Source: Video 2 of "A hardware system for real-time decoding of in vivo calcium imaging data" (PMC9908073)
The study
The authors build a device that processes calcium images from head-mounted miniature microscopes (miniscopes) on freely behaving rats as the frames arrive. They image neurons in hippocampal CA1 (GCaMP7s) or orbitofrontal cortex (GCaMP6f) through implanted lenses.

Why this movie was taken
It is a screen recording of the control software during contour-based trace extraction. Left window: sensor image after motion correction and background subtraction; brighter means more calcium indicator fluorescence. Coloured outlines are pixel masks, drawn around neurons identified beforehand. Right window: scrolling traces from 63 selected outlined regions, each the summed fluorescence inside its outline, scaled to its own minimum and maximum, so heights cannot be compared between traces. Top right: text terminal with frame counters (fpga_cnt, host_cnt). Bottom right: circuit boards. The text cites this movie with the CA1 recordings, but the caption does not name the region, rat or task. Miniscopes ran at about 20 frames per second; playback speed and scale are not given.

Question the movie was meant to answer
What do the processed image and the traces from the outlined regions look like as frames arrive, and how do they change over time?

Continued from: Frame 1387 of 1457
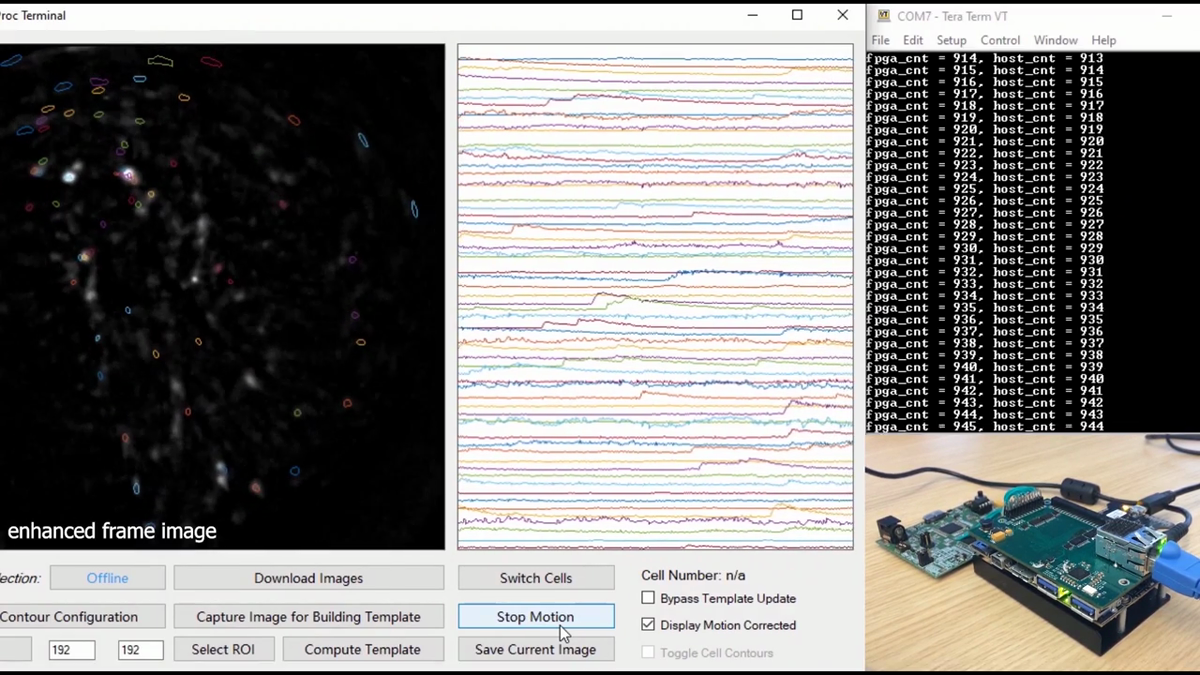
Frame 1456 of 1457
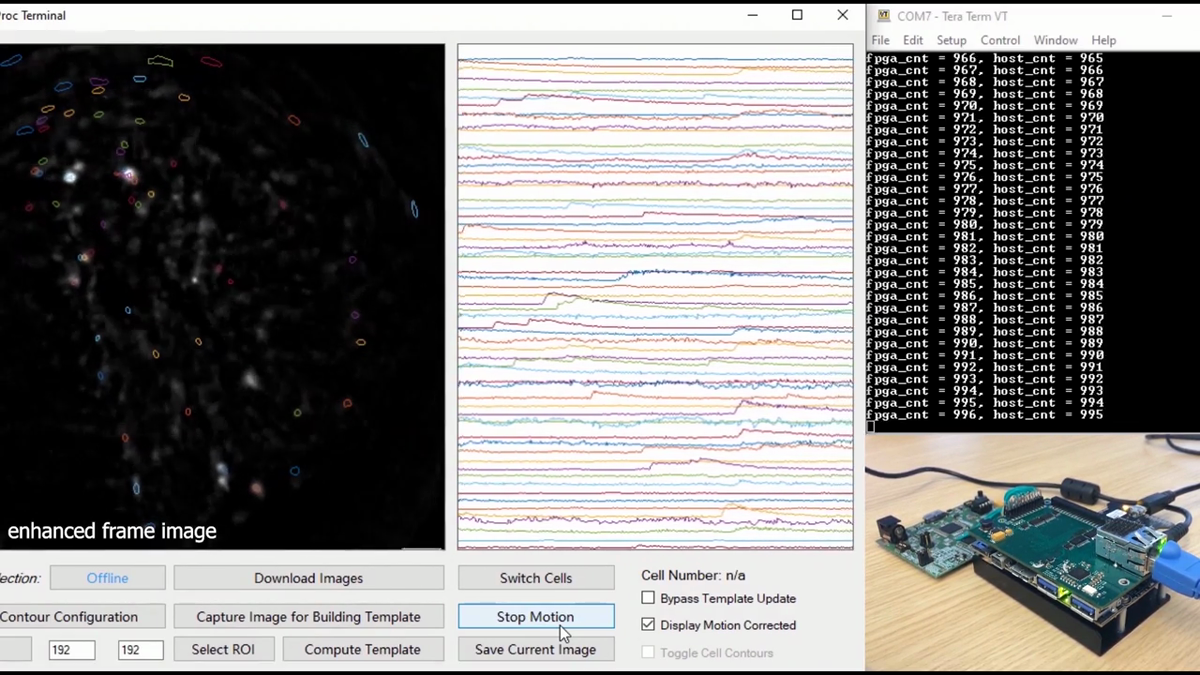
The population is mainly clearing calcium after the third wave. Over 51 counted frames (945 to 996, about 2.5 seconds at 20 per second), the lower trace that had jumped sharply keeps sinking, and another strong lower riser also falls, while some gentler risers stay raised or drift down slowly. Unequal decay favours separate calcium transients over one shared movement, which should reverse in all traces together, though a lasting focus shift could still contribute to the gentler steps. The noisy mid-stack trace sags farther from its plateau, as expected if spiking slows and removal overtakes entry.

One modest new event appears: the outlined cell a little farther down from the cell below the bright pair brightens by about half in small steps, and its upper-half trace climbs with it. The cell below the bright pair weakens but stays lit, consistent with partial clearance.

The bright pair persists to the end, about 49 seconds in all, drifting by only about 5 to 15% while active cells change two- to fourfold and lose half their signal in roughly two to four seconds. That rules out one slowly decaying burst and makes a high resting signal likelier than repeated bursts, though saturation and the missing outline on one member leave some doubt.

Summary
Neurons in rat brain, probably CA1, report spiking indirectly: spikes admit calcium, GCaMP binds it and brightens, and the signal fades as calcium is removed and unbinds. The counter reaches 996, about 50 seconds of neural time at 20 frames per second, probably replayed from storage.

The first cells brighten within two seconds, and others follow one by one to about six seconds. Then about ten outlined cells rise almost together, near 7 to 8 seconds. Two similar waves come near 27 and 44 seconds and re-use part of the same group, including the cell below the bright pair. Between waves, cells fire singly: one across the field rises near 16 seconds and again near 25, another near 21 and again near 32. Most traces stay flat at any moment.

Quick rises and slower falls, usually losing half in about two to four seconds, fit bursts followed by clearance; plateaus and double steps suggest further spikes. The bright pair stays nearly constant, most simply from high resting signal.

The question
The movie answers this well for many regions. The processed image shows compact bright cells on a dark field, with residual streaks that may be neuropil. Traces begin as stubs (frame 130), show staggered steps by frame 262, a near-synchronous wave by frame 367, and rises, plateaus and decays by frame 619. Frames 865 and 1387 catch the second and third waves. Outlines and traces share colours, and for many outlined cells the brightness inside the outline follows one trace closely, so the traces do follow changing calcium in separate places as frames arrive.

It does not show spike times or comparable amplitudes. Some bright spots have no outline, some outlines overlap one cell (three on the cell below the pair), and a few outlined cells lie outside the cropped view. Region, task and behaviour are not given, so the activity cannot be tied to place or action.

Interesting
1. Two neighbouring cells stay bright for about 49 seconds, drifting by only about 5 to 15% while others change two- to fourfold. They may be rich in indicator or unhealthy; steady firing is possible but less likely, and saturation could hide small changes. Unscaled signals and histology for nuclear GCaMP filling would help.

2. Near-synchronous waves occur three times, about 20 and 17 seconds apart, with overlapping members. When each cell's events are shifted at random in time, so many cells rarely start within one second (under 1% of trials). I am fairly confident of the grouping and the re-use. Its cause is a guess: laps or returns to one place if these are CA1 place cells, or another repeated behaviour. Streaks change at the same times, so neuropil and slight movement may add to it. Aligning events with the rat's position and with motion estimates would test this.

3. Individual cells can be recruited repeatedly outside the waves: the third bright cell of the opening fades, then brightens again near 35 seconds, and two cells across the field each rise twice about ten seconds apart. Recovery rules out bleaching. The long decays fit a slow indicator such as GCaMP7s, which others have used in rat CA1 (PMC10121160), probably prolonged by further spikes.

